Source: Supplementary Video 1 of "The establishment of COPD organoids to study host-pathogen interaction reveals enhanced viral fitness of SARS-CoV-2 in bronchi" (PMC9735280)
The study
The authors grow three-dimensional organoids from nasopharyngeal and bronchial epithelial cells of healthy donors and of people with chronic obstructive pulmonary disease (COPD), characterise them, and use them to study infection by viruses and bacteria.

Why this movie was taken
It is part of the basic description of the organoids. It shows live human bronchial organoids in the 'basal-out' orientation, meaning the basal side of the epithelium faces outward and the apical side faces an enclosed lumen. It is a single panel of transmitted light (brightfield) with no fluorescent marker, so no colour reports a molecule or cell type. The methods describe an inverted Nikon Eclipse Ti-U microscope for live imaging, with organoids in Matrigel or suspension. Several organoids of different sizes lie at different focal depths. The donor's disease status, organoid age, magnification, frame interval and total duration are not stated for this movie; no clock, label or scale bar is visible in the frames seen.

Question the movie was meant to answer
Is there any visible activity in living basal-out bronchial organoids, and if so, where and of what kind?

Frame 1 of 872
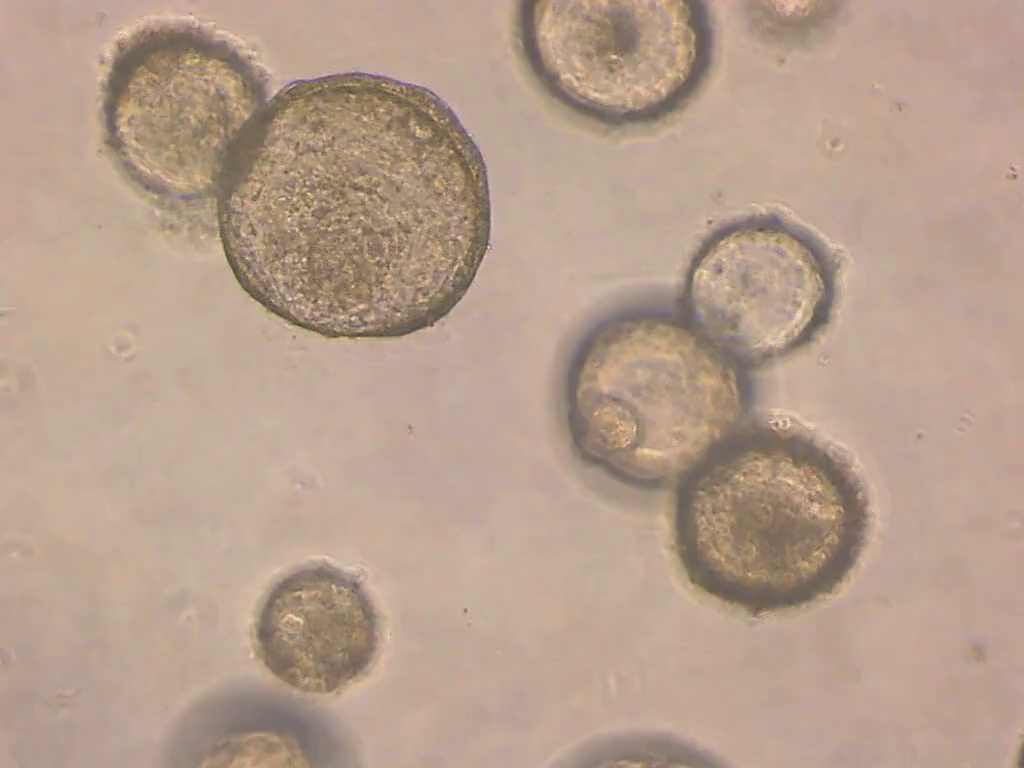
Bronchial epithelial cells have built closed, hollow spheres here, each a miniature airway turned inward. In airway epithelium generally, basal stem cells sit on the matrix side and renew secretory cells, which release mucins and other secretions, and multiciliated cells, whose beating cilia move that fluid and mucus. In the basal-out arrangement the cilia and secretions face a sealed lumen, so mucus and shed cells have no exit and should collect inside. Ion and water transport into the lumen probably helps keep the spheres inflated and round.

The organoids look intact. The largest has a continuous, smooth wall around a densely granular interior, which could be luminal mucus and cell debris but may partly be the epithelium seen face-on through the sphere. Neighbours range from fairly clear to dark and crowded, suggesting different amounts of retained material or different wall thickness, though focal depth contributes. One organoid in the touching group of three contains a compact round body, perhaps a shed cell cluster or an infolding of its wall.

Without a marker, cell types cannot be assigned, and individual cilia are not resolved. The movie tests for motion: ciliary beating should make the apical surface flicker or stir luminal contents while the outer basal contour stays still; whole-organoid rotation would carry the wall too. A single frame cannot show either.

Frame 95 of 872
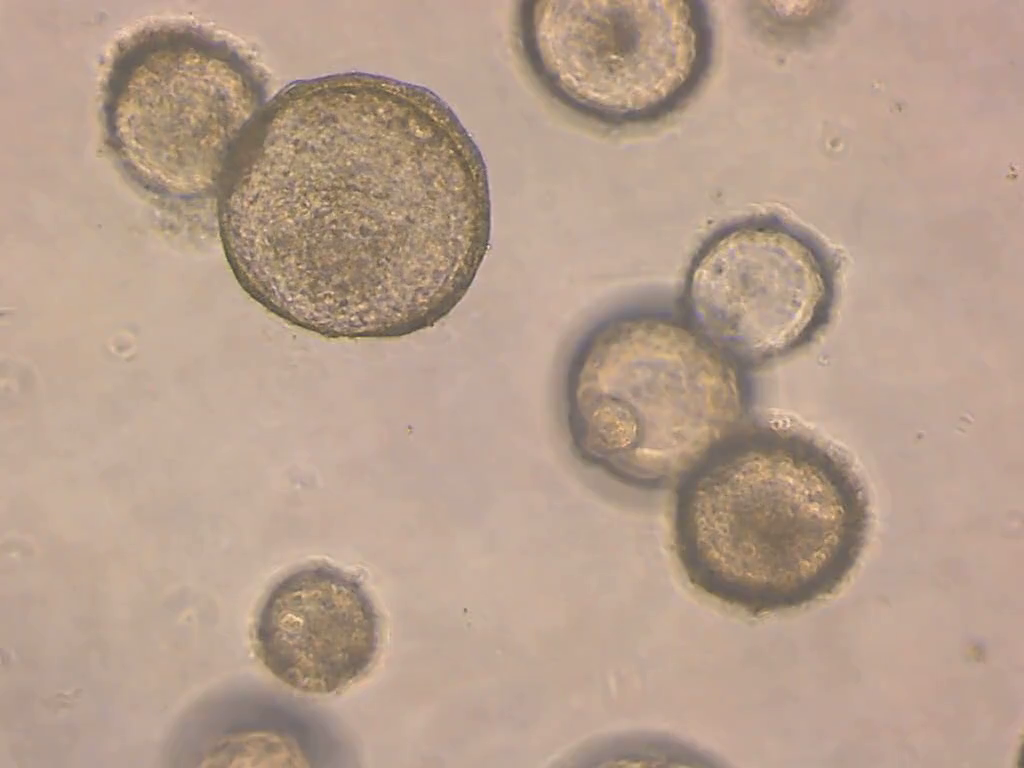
The largest organoid is swirling its luminal contents counterclockwise as viewed, while its epithelial wall holds still. Grains in the lower lumen drift away from the attached neighbour, grains on the neighbour's side drift downward, and grains in the upper lumen drift back toward it; only on the far side are the two directions about balanced. They glide rather than jump, covering about 5% of the organoid's diameter in this interval. The basal outline, the contact with the neighbour and a bright inclusion near the wall keep their places. That rules out rotation of the whole sphere, and suggests that much of the granularity is loose mucus and shed cell debris, rather than epithelium seen face-on.

Cilia beating on the enclosed apical surface are the likeliest drive: with no outlet, the flow they generate has to recirculate. In other work, healthy airway organoids show a directional mucus spin attributed to coordinated ciliary beating, and organoids from patients with primary ciliary dyskinesia lack it (PMC8647008). No cilia are resolved here.

The darkest organoid in the group of three also moves its contents, more slowly, with most grains on the side nearer its neighbours drifting one way. The compact body next door stays put, so it is either anchored to the wall or not exposed to strong flow.

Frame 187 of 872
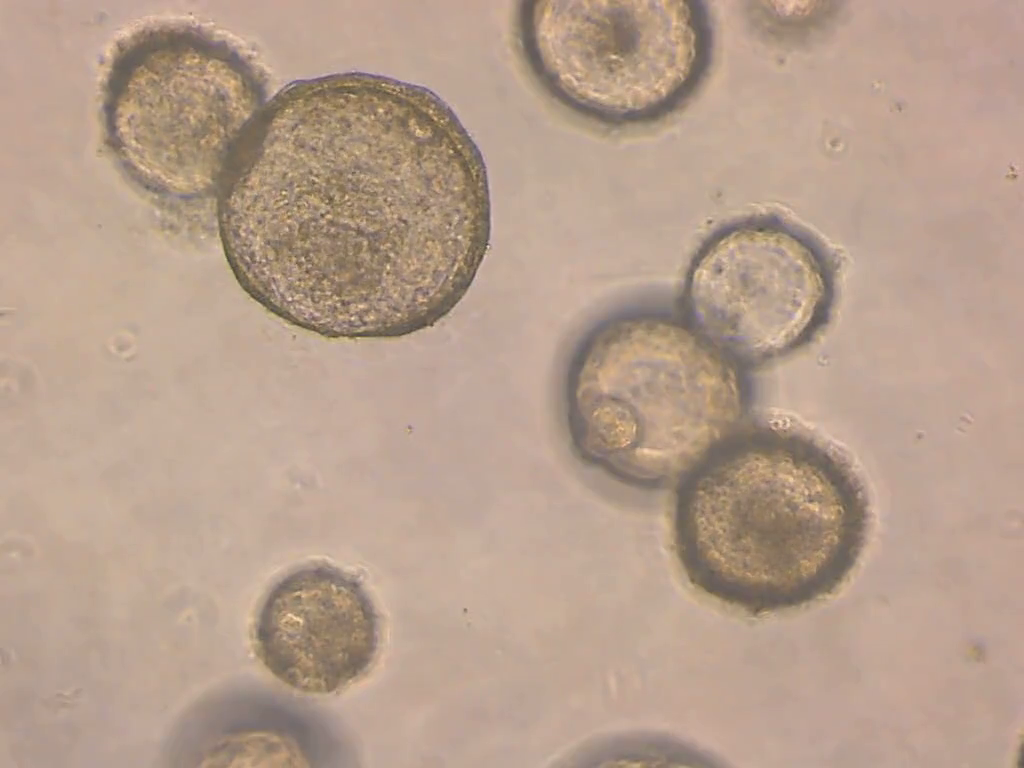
The largest organoid keeps its luminal contents circulating counterclockwise, so the stirring is sustained rather than a single burst. Grains still stream away from the attached neighbour in the lower lumen, and those on the far side now rise more often than they fall. The darker patch below the centre moves with this lower stream, by nearly a tenth of the organoid's diameter, while grains arch over it. It is therefore probably a loose mass of mucus and shed cells carried by the flow, although a change in which layers overlap there could look similar.

Not everything turns the same way. A dark clump just under the upper wall drifts away from the attached neighbour, against the main swirl, so a second stream probably runs at another depth.

The wall and the bright inclusion beside it again hold still, so neither wall contraction nor rotation of the sphere explains the movement. Continuous ciliary beating remains the likeliest drive; random jostling would not carry grains along steady paths. The darkest organoid in the group of three keeps up its slower drift. Its paler neighbours, including the one with the compact body, show no directed movement, which could reflect few cilia, stiff mucus or too little loose material to reveal flow.

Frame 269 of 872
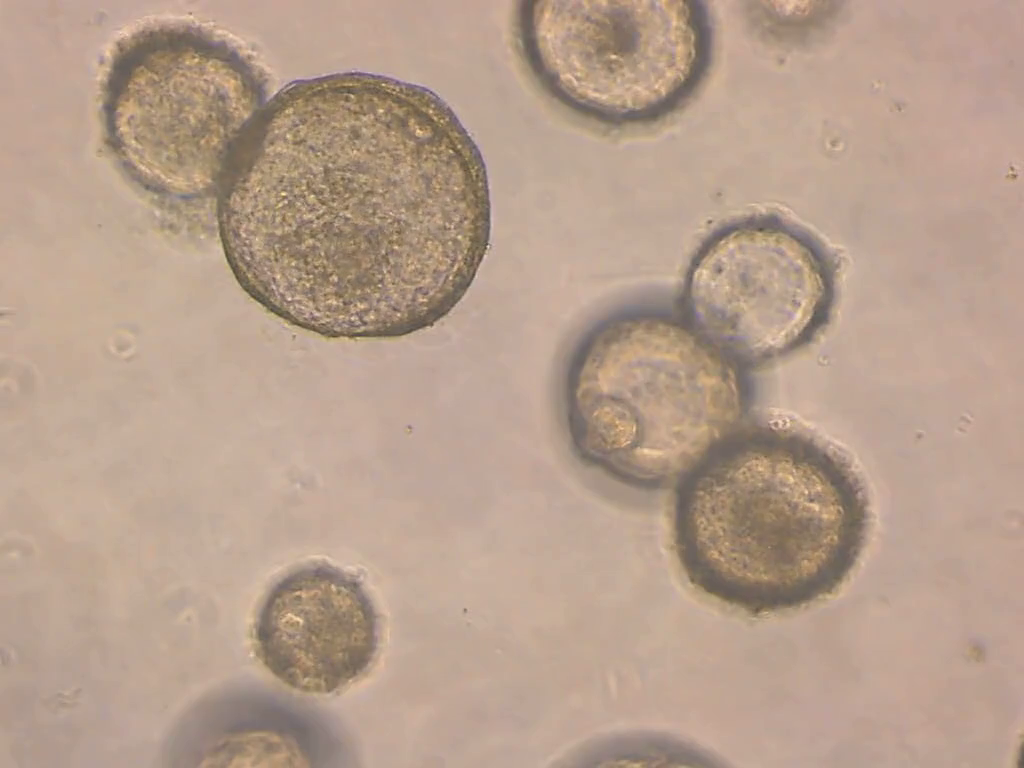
The largest organoid is still circulating its luminal contents, with no sign of slowing, stopping or emptying, and the rising stream on the side away from the attached neighbour has strengthened. Most grains there now move upward, continuing the counterclockwise path from the lower lumen. The darker patch follows the same turn: it shifts up toward the centre by nearly a tenth of the organoid's diameter while its upper border blurs. That favours loosely held mucus and debris carried by the flow over a structure fixed to the epithelium, though layers overlapping in depth could also soften its edge.

On the side nearer the attached neighbour, many grains now move upward across the others moving downward. Two streams crossing without colliding probably lie at different depths in the lumen, as does the dark clump still drifting the opposite way beneath the upper wall.

The activity stays inside. Specks just outside the wall, the attached neighbour and the basal outline all keep their places. This fits cilia facing the lumen, since outward-facing cilia would be expected to stir nearby particles or push the organoid, although Matrigel, if present, could hold both still. The darkest organoid in the group of three continues its slower directed drift, while the compact body next door stays fixed.

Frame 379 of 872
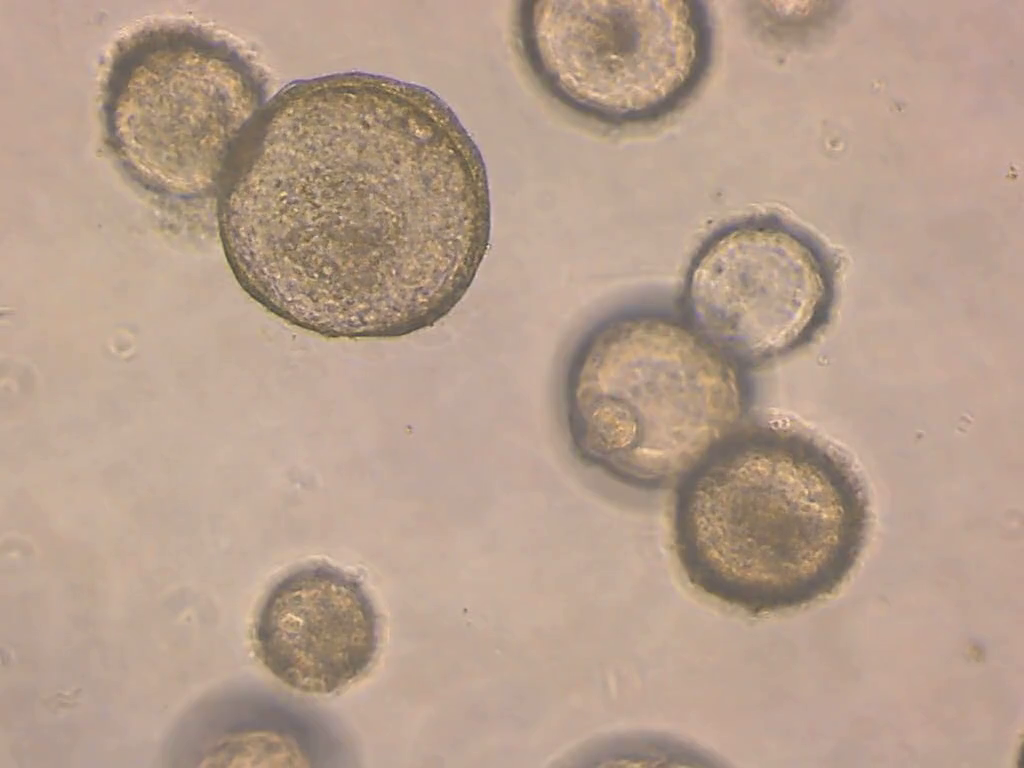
The largest organoid is still stirring its lumen, and its contents now move as two overlapping streams. The main, counterclockwise one is clear where grains leave the attached neighbour along the lower lumen and rise on the far side. On the neighbour's side and across the upper lumen, nearly as many grains travel against it. Streams that cross without disturbing each other probably occupy different depths, as expected if the near and far walls of the sphere drive flow in different directions.

By the end of the interval, grains lie in nested arcs around the darker zone below the centre. That zone, which had been travelling, has nearly stopped. It may have reached a slow region between descending and rising grains, where mucus and debris linger. Coordinated beating over patches of the wall could create such a pattern; in other human bronchial cultures, cilia form domains with circular beat alignment that drive circular mucus flow (PMC5799192).

The dark clump near the upper wall turns inward, still against the main swirl. The epithelial wall and its bright inclusion hold still. The darkest organoid in the group of three keeps its slower drift, while the compact body next door stays fixed.

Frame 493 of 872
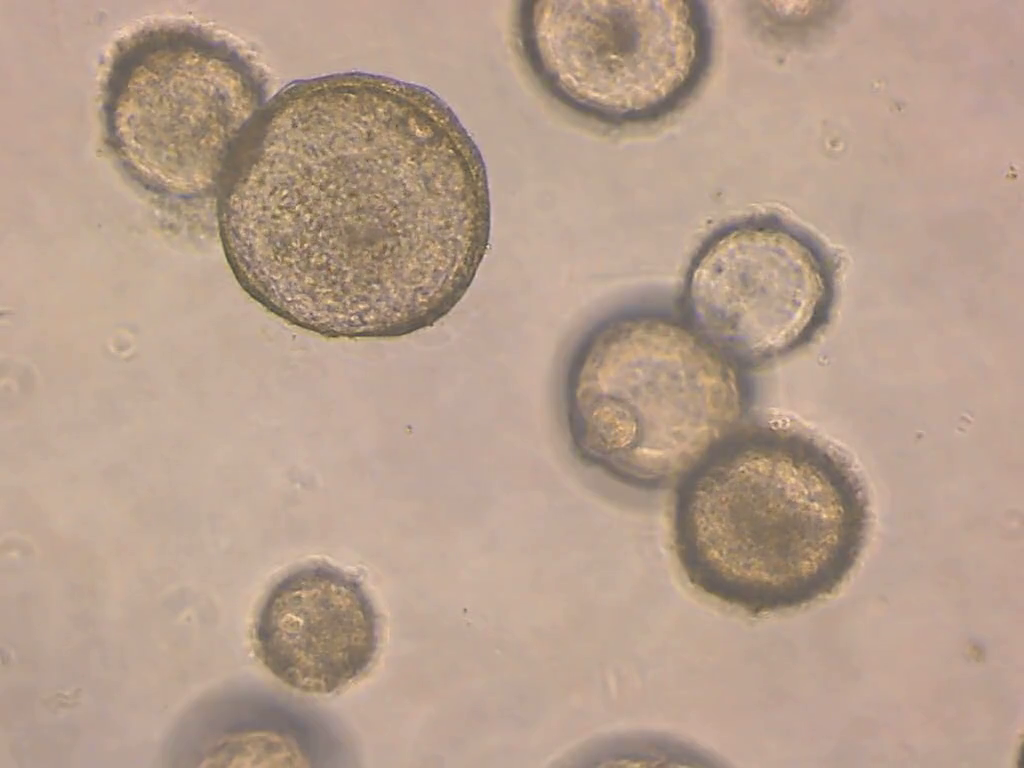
The largest organoid goes on stirring its lumen, and the counterclockwise swirl is now strongest on the side away from the attached neighbour, where nearly all moving grains rise. Grains in the lower lumen still feed that stream, and most on the neighbour's side descend. A minority cross the other way there and in the upper lumen, so the contents probably still move in layers at different depths rather than as one rigid mass.

The darker zone just below the centre holds its place and becomes smoother and more sharply set off, while coarse bright grains stay crowded on the side nearer the attached neighbour. A place between the descending and rising streams should be slow, so fine mucus could linger there while larger debris is carried around it; that sorting is a guess.

Just inside the lower wall, a granular rim barely changes. It is probably epithelium seen obliquely, so part of the granularity may be cells after all, with mobile material filling the lumen they enclose.

The darkest organoid in the group of three continues its slower drift, while its neighbours and the compact body hold still.

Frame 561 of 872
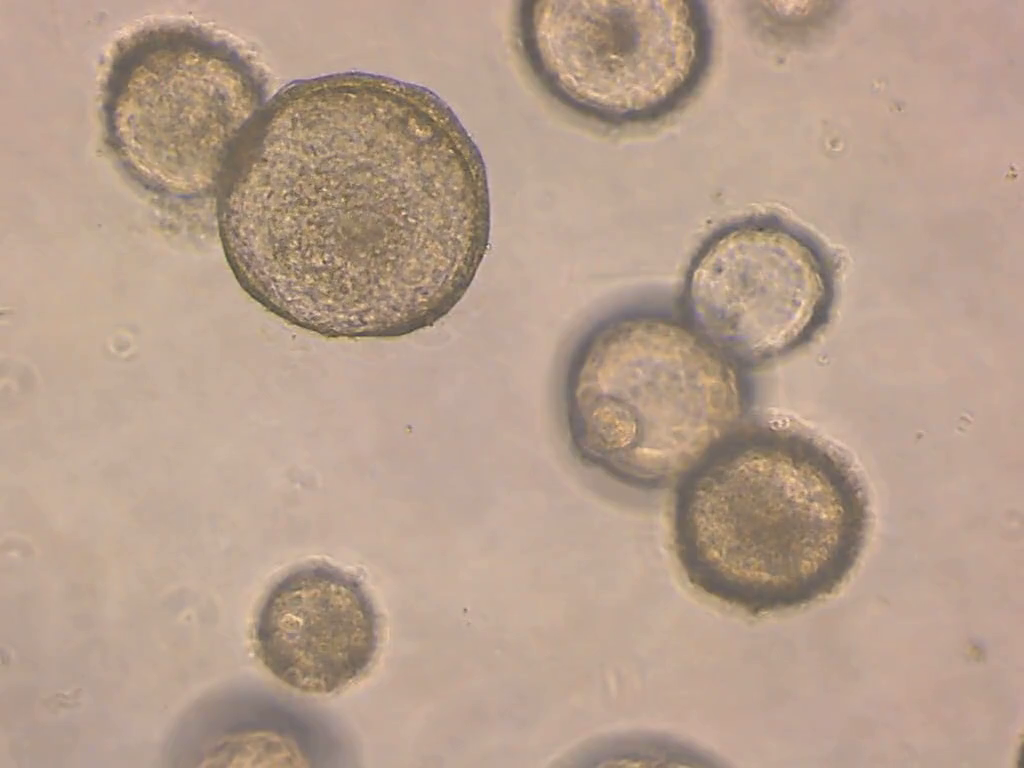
The largest organoid keeps circulating its contents, with the rising stream on the far side as strong as before. Grains there climb steadily, grains in the lower lumen move away from the attached neighbour to join them, and the smooth, dark zone just below the centre keeps its place while its surroundings are replaced. By the end, grains lie in loose rings around it. This is what would be expected near the axis of a counterclockwise swirl, where fluid moves least and fine mucus could linger.

The returning half of the swirl is harder to read. On the neighbour's side, about as many grains rise as descend, and the upper lumen is nearly as mixed, so a counter-stream at another depth probably lies over or under the main one. The pattern therefore suggests several patches of beating cilia, not all aligned, but beating itself is still unresolved.

The wall, its bright inclusion and the granular lower rim hold still. The darkest organoid in the group of three continues its slower, directed drift; the others show no clear flow.

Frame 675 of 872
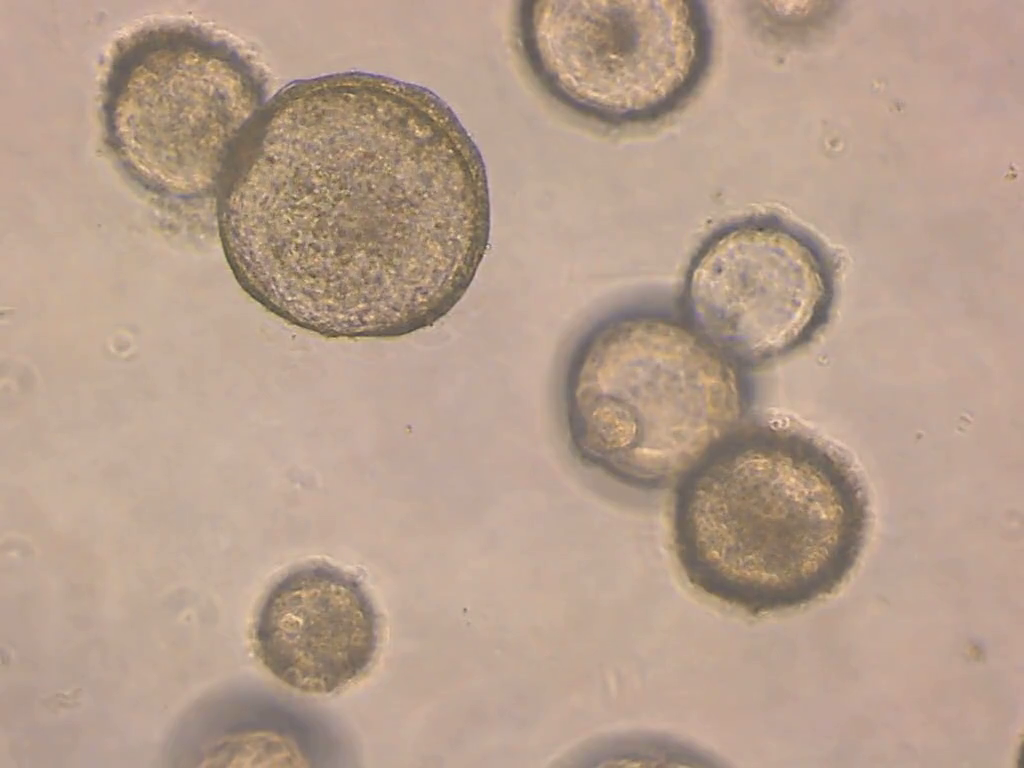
The largest organoid keeps its luminal contents moving counterclockwise, and the smooth zone near the middle of the swirl begins to move again. It holds its place for about the first half of the interval, then shifts slightly upward, toward the centre. By the end its edge is less distinct and grains occupy part of its former site, but the zone itself remains the smoothest part of the contents. Debris is therefore following behind a displaced mass or slow region, rather than filling it in.

The shift goes the same way as the grains rising on the side away from the attached neighbour, so the zone may be a loose mass of mucus nudged along by that stream. Alternatively, the axis of the swirl may be moving as the balance of ciliary drive around the wall changes.

Most grains on the neighbour's side still descend, but in the upper lumen slightly more now run against the main swirl than with it. The epithelial wall, the inclusion beside it and the granular lower rim stay in place, again pointing to a drive at the apical surface. The darkest organoid in the group of three continues its slower drift, and the compact body next door remains fixed.

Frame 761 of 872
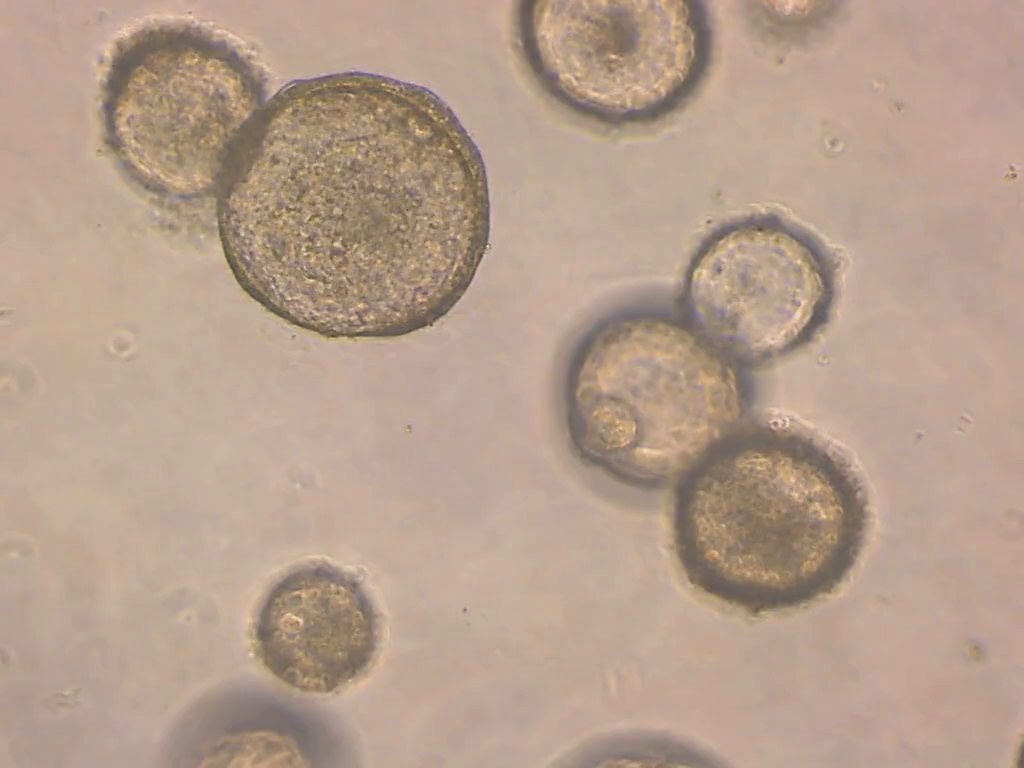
The largest organoid keeps stirring its lumen, while the smooth zone creeps a little farther toward the centre. The zone stays finer in texture than its surroundings throughout, and coarser dark grains remain on the side nearer the attached neighbour. Its slow travel argues against a fixed thickening of the epithelium, and fits either a loose mucus mass or a shifting slow region in the flow.

The main stream still carries grains away from the neighbour in the lower lumen and up the far side, but the neighbour's side no longer completes a clean loop: slightly more grains rise there than descend. Another dark clump beneath the upper wall drifts away from the neighbour, also against the main swirl. The counter-stream has therefore gained ground in that half of the lumen, perhaps because material from another depth has moved in or because locally aligned cilia drive it more strongly. Beating itself is not resolved.

The epithelial wall, its inclusion and the granular lower rim hold still. The darkest organoid in the group of three keeps drifting its contents; the other organoids, including the one with the compact body, show no clear flow.

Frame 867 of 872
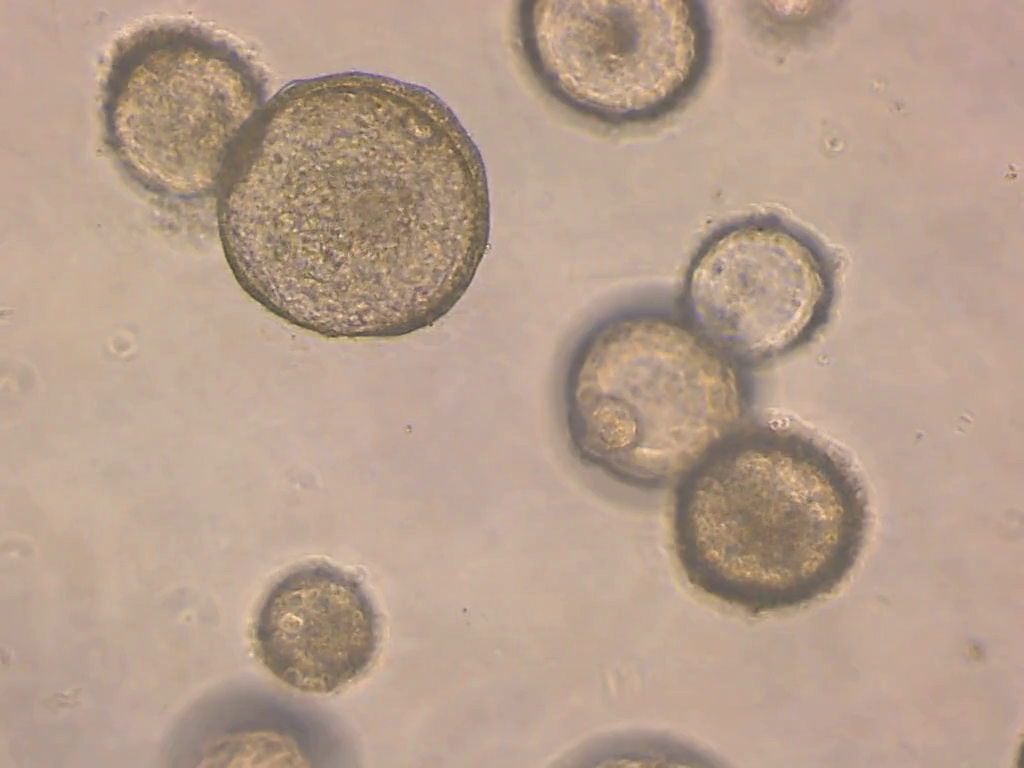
The largest organoid is still stirring its lumen as the movie closes, with grains moving about as fast as at the start, so the drive shows no sign of tiring and the contents no sign of setting. The layout of the flow, however, has changed. Grains on the side away from the attached neighbour still rise almost without exception, but those on the neighbour's side and in the upper lumen now move against the original counterclockwise swirl slightly more often than with it. The outer wall stays about as sharp as before, so a change of focus is an unlikely cause; overlapping streams at different depths, driven by differently aligned cilia, would explain it.

The smooth zone shifts by about another 5% of the organoid's diameter and ends close to the centre, with loose arcs of grains around it. Coarse grains remain crowded on the neighbour's side rather than spreading evenly.

The wall and its inclusion hold still, so the activity is internal, as expected if cilia beat on the enclosed apical surface. Beating itself was never resolved, so cilia remain an inference from the sustained, directed flow. The darkest organoid in the group of three still drifts its contents slowly, and the compact body next door stays fixed; stillness there does not prove that cilia are absent.

